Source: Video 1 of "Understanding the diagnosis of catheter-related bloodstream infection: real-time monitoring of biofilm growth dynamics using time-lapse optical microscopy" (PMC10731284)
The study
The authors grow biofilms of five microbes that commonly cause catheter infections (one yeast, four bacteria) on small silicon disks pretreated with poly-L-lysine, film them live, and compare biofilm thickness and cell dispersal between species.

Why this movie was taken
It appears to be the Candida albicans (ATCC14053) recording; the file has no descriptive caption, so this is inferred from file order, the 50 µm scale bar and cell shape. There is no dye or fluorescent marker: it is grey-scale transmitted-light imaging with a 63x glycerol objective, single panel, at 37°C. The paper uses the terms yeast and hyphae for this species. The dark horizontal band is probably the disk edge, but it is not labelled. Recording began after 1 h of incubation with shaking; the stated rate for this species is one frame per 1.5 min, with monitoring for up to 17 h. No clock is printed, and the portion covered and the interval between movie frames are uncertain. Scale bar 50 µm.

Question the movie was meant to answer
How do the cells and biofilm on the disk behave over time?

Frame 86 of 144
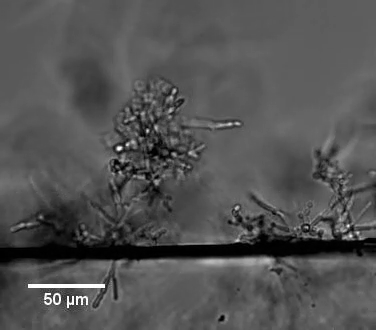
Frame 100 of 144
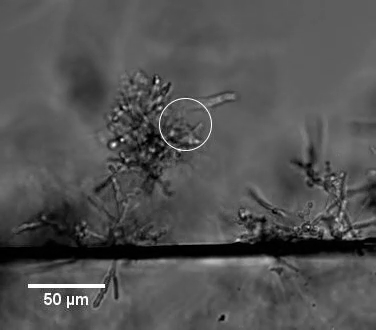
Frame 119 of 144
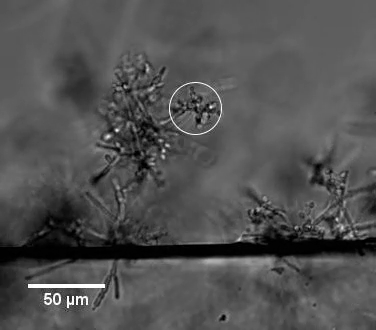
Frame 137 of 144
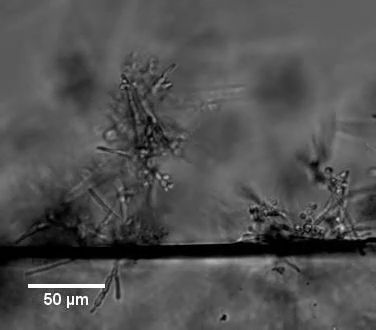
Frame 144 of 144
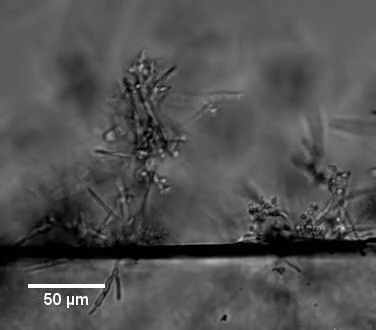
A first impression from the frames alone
A grape-like group of rounded cells swings out on a thin hypha and is gone, leaving the bare hypha. Seen: a short hypha at the flank becomes sharp (frames 107-111), rounded cells become clear beside it (115), and a compact group about 30 µm across stands clear of the body, apparently joined by a thin filament (119). By 123 the group is absent, a thin hypha with a small bright, slightly hooked tip remains, and a blurred mass lies just beyond. The body hardly moves during the loss. Inference: the bond between yeast-like cells and their supporting hypha failed, releasing a multicellular unit and not single yeast. Established: yeast budded from hyphae are a known dispersal form in Candida, and release of a whole cluster would deliver many cells at once. The passage from sharp to blurred was not captured.

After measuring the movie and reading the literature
Yeast clump breaks off Candida biofilm, as authors report
In one event in one film, a clump of yeast cells about 30 micrometres across leaves the side of a Candida biofilm, very probably by breaking away whole, which is the cluster-type release the authors circled and describe in their paper.

What could not be tested comes first: there is no depth information and no image between the last with the group and the first without it. Detachment is inferred, in 1 of 1 event in one Candida movie.

The event itself is seen. The 144 frames hold 64 distinct images. Rounded cells gather at the flank from 107 to 116. At 119 a group about 30 µm across stands clear with a curved filament leading to it, and in the next distinct image it is gone. Local detail falls from 11.5 to 3.75 while the body (9.11 to 8.79) and right colony (6.70 to 6.69) barely change. In that same step a dark blurred mass appears just beyond, where none had been, and travels a further 41 µm.

The likeliest reading, at about 85%, is that the group broke away whole and drifted out of focus. Against it, the mass slows after 135, and the aggregate itself gradually loses focus, so a tether could be hidden. But such a tether would have to span 89 µm, and the distance grew 21 µm in one image.

Two details of the first reading fail. The body does move: with the disk still, it sinks 5.5 µm over the three images that begin with the loss, the largest such move in the movie, then moves back up. This would fit loss of a load, but the return and the lack of a comparable sag after the other marked losses weaken that. And the bare hypha is probably not the stalk: a line of like slope was found in 6 of 6 images before the group stood clear (weakly in one) and 3 of 3 after, while the filament at 119 follows another course and is not seen at 121 or 123. Where the bond broke, and why, is untested.

The biology is already in the source paper. The authors circled this place in the movie and write that Candida cells dispersed 'by detachment in clusters' and that 'these aggregates detached from the hyphae tips'. Their Discussion argues that clusters may disperse more successfully than single cells. Fig. 2B shows losses at the top of the aggregate, apparently earlier ones than this. Bacterial Videos 2, 4 and 5 also show marked losses, but cannot test the yeast-and-hypha form. The authors caution that aggregates were present at 1 h, so some shedding may come from clumps in the inoculum.

Earlier work reports yeast-form dispersal throughout growth (PMC2847914) and early whole-biofilm detachment (PMC2647545). What remains as new is measurement of one event and a correction of its detail.

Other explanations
1. Still tethered, swung out of focus (about 10%). For: filament at 119; late slowing; body sag and return; body losing focus. Against: the tether would need to span at least 89 µm in projection; no line to the mass is seen; a 21 µm gain in one image is too fast for hyphal growth (established knowledge). Test: z-stack.

2. Loose clump, not part of this biofilm, passing through focus (about 4%). For: other blurred masses drift across the field, and the authors note aggregates present at 1 h. Against: rounded cells at that flank over several images (107-116) and a filament reaching the group at 119.

3. Focus step, splice or overlay (under 1%). Against: local change only, circle unchanged.

4. Blurred mass unrelated, group broken into single cells (about 1%). Against: the mass is absent at 119, present in the next image, and of the size expected of a defocused group.

Cause of release (convection, buoyancy, growth forces, active dispersal): cannot tell.

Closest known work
Nearest: PMC10731284 (source, opened). Same movie, same event class, same interpretation, place circled. Left as new: only measurements of one event (size, timing, drift, body sag) and the correction about the hypha.

PMC2847914 (Uppuluri 2010, passages read): dispersal throughout biofilm growth, mainly yeast-form cells, lateral yeast as source, passive erosion suggested early. Differs: cells counted in flow-through, not one cluster filmed.

PMC2647545 (Sellam 2009, passages read): early biofilm loses surface adhesion and lifts off under flow. Differs: whole biofilm.

PMC5715965 and PMC6707306 (passages read): detachment rates by real-time flow imaging. Differs: biomass rates; no cluster followed from a hypha in the passages read.

PMC6106089 (search opening only): dispersed cells are yeast from the topmost hyphal layers.

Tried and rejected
- Global focus step, splice or circle as cause: rejected.
- Whole-movie null for sharpness loss: not used. The event's ratio is 0.35, and 18 of 2,139 box-steps fall at or below 0.4, but several coincide with circles being drawn, moved or removed.
- My first summary of body motion (at most about 3 px per image) hid a cumulative 8.3 px; corrected by checks.
- First hypha profile along a fixed path was inconclusive because the body moves; replaced by a blind line search.
- The same search in the filament zone before 119 gives high values from the body's own edge (44-103), so it cannot show when the filament formed.
- Tracking of the lower blurred mass: contaminated by the body, not used.
- Cell count in the group: not reliable at this resolution.

